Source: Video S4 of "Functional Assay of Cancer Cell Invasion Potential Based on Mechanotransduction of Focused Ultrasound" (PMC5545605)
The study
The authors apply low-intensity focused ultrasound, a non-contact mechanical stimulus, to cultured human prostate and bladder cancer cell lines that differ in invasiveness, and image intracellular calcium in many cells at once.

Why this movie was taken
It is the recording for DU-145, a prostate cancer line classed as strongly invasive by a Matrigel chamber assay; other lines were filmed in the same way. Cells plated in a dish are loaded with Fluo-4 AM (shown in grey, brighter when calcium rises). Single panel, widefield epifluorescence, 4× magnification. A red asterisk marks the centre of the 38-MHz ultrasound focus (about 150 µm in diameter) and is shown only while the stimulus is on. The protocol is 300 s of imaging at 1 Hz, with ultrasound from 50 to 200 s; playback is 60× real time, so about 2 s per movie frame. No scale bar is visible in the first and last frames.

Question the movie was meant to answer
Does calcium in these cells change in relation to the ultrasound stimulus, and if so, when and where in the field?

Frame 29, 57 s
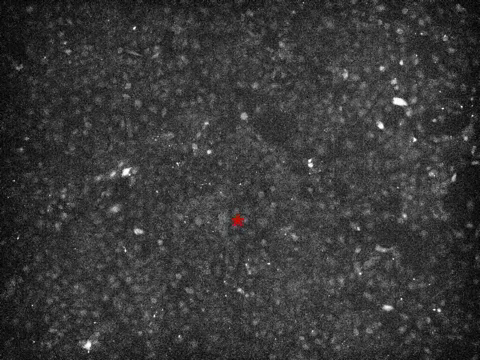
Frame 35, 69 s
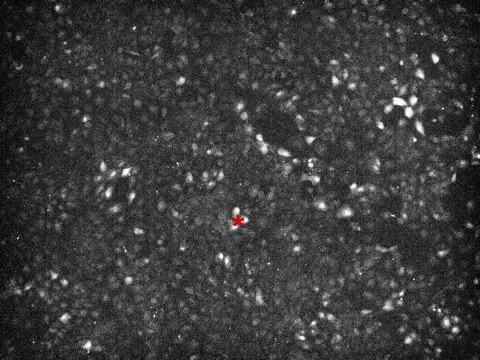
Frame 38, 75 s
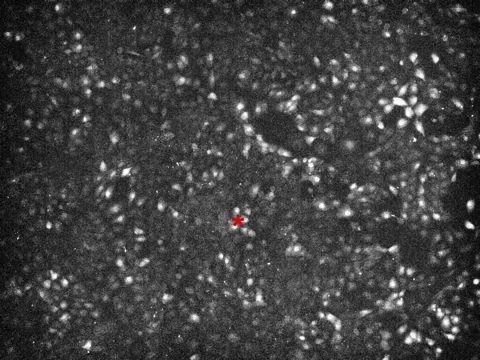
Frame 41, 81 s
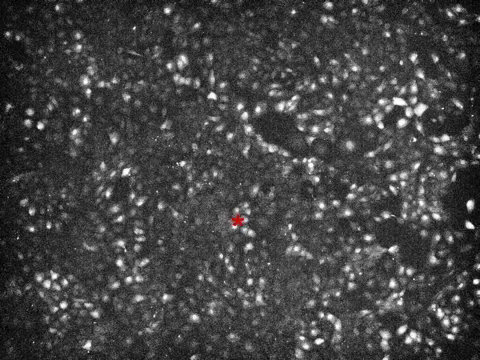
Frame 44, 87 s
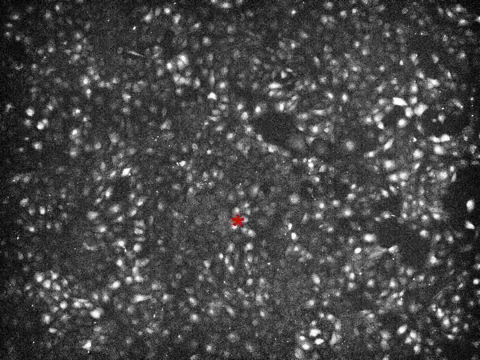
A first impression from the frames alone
Focal and distant cells switch on almost together after about 10 s, with no travelling front. Frames: almost nothing rises in the first 8 s of ultrasound. Cells at the focus then brighten at 59–61 s and scattered distant cells from 61–63 s, with dim cells in between. Delay does not grow with distance. Known: diffusion of a messenger from one small spot across the field should take much longer. Inference: the trigger probably reaches the whole field, for example by streaming, acoustic reflections or plate waves, or by vibration, and then needs seconds to build up. The companion PC-3 recording reportedly shows a front, so the difference may lie in the cells or in the coupling of this dish.

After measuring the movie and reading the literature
Distant cancer cells respond without a clear wave
In one film of DU-145 prostate cancer cells, 683 responding cells showed no detectable link between response time and distance from an ultrasound spot, and some cells over half a millimetre away lit up within about 4 seconds of the first cells at the spot, whereas films of PC-3 and T24/83 cells showed an outward spread.

The limit comes first: the deciding tests (tracer beads, viscous medium, apyrase and a moved focus in one DU-145 dish) cannot be run from these movies, and a wave at the published 106 µm/s is not excluded. Shuffled onsets with that delay added give first-quartile slopes of 1.8-15.6 s/mm, and the observed 2.2 is just inside.

What is seen is this. DU-145 cells stayed nearly silent for about 10 s of ultrasound. New rises then jumped from 1-3 per frame to 10 at frame 30 and 32 at frame 32. Six of the 16 events at frames 30-31, and 25 of 48 at frames 30-32, were over 500 µm from the focus; only 2 of 9 events in frames 25-29 were. Four listed cells 698-834 µm away start at frames 30-31, alongside a focal cell at frame 30. Cells under the asterisk are hidden and could have started earlier.

Across the field, onset shows no detectable order with distance (rho 0.06, n=683), whereas the same code finds it in PC-3 (0.30, n=589) and T24/83 (0.37, n=450). A second detector agrees: 0.007 (n=963) against 0.31 and 0.32, with the best DU-145 origin at the right edge. Slower waves of 50-77 µm/s do not fit. Against a flat pattern, the first 100 events are somewhat nearer the focus than chance (494 against 576 µm, p=0.002). Against a strong focal lead, 11 cells close to the focus are not significantly early (p=0.12).

The cause is untested. As ultrasound starts, a loose bright pair vanishes and background dims 15-19% in DU-145; objects shift in BPH-1 and PNT1A. Flow spreading a messenger is my preferred reading, at about 40%. But DU-145 lost 6 objects and gained 4 against 1 and 3 in its control interval, dimming may be optical, and PC-3 has a strong jolt yet keeps its front. ATP dependence is known from PC-3 (PMC7325310), not from this dish. A fast wave blurred by cell variation stands at about 33%, and the first reader's direct whole-field trigger at about 20%.

The source paper plots this recording in Fig. 3 as a nearly vertical band with a line labelled 106 µm/s. What is left as new is the comparison with PC-3 and T24/83 and the doubt about that speed. With one DU-145 movie, cell line and dish cannot be separated.

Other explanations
1. A focal wave at about 100 µm/s or faster, blurred by cell-to-cell scatter (the paper's reading): about 33%. For: simulated 106 µm/s delays include the observed slope; weak early focal bias. Against: rho 0.06 and 0.007, best origin at the right edge, 6 of 16 earliest events beyond 500 µm, where 106 µm/s needs at least 4.7 s. Hidden cells under the asterisk could lessen this last point.
2. Direct whole-field trigger (flow shear, vibration, reflection) with slow internal build-up, the first reader's idea: about 20%. For: near-simultaneous far starts; weak focal lead (near cells p=0.12). Against: PC-3 and T24/83 in the same rig start at or near the focus; the 3 weakly invasive dishes do not respond, although objects move in at least BPH-1 and PNT1A (cell type is a confound); the Mylar control argues against reflection and surface waves, but in PC-3 only. Not tested in DU-145.
3. Spontaneous activity, heating or handling at the same moment: about 5%. Against: near-silent baseline and burst about 10 s after onset. For: no sham recording exists, and the mean signal peaks near frame 66 and declines from then on, about 65 s before ultrasound ends.
4. Display or compression artefact: about 2%. Rises are cell-sized, last many frames and survive local background subtraction.

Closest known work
Nearest: PMC5545605 (source, opened): same recording, plotted in Fig. 3, read as a focal wave at 106 µm/s. Left as new: a measured lack of detectable ordering in DU-145 beside positive controls in PC-3 and T24/83, and the doubt this casts on the fitted speed.
PMC7325310 (passages opened): same group, PC-3; apyrase, suramin or PPADS abolish the response, PANX1 mediates ATP release, and waves are said to spread from the focus. DU-145 is not among the invasive lines listed in the passage read.
PMC7804118 (passages opened): 33-MHz surface-acoustic-wave streaming shear raises calcium in single Piezo1 HEK cells; not a distant-field response.
PMC3368843 (abstract listing only): focused radiation force and calcium in osteoblasts.
PMC5640625 (abstract listing only): astrocyte waves spread distally by extracellular ATP diffusion, without ultrasound.

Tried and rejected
Without an early-time cut PC-3 gave many 'onsets' at 0-4 s; they coincide with bright spots lost across the field at ultrasound onset, a mechanical jolt, so early events were excluded in the later fits. The lost-object output for T24/83 and RT112/84 was truncated and is not used. Lateral drift is 0.05 px or less in DU-145. Gap distance (rho 0.15) and density (rho -0.05) explain little. A different origin gives rho about 0.21 at the right edge. Dimming alone was rejected as proof of streaming. Debris was not tracked, so flow speed is unknown. No further measurement could be run because the call budget was used up.

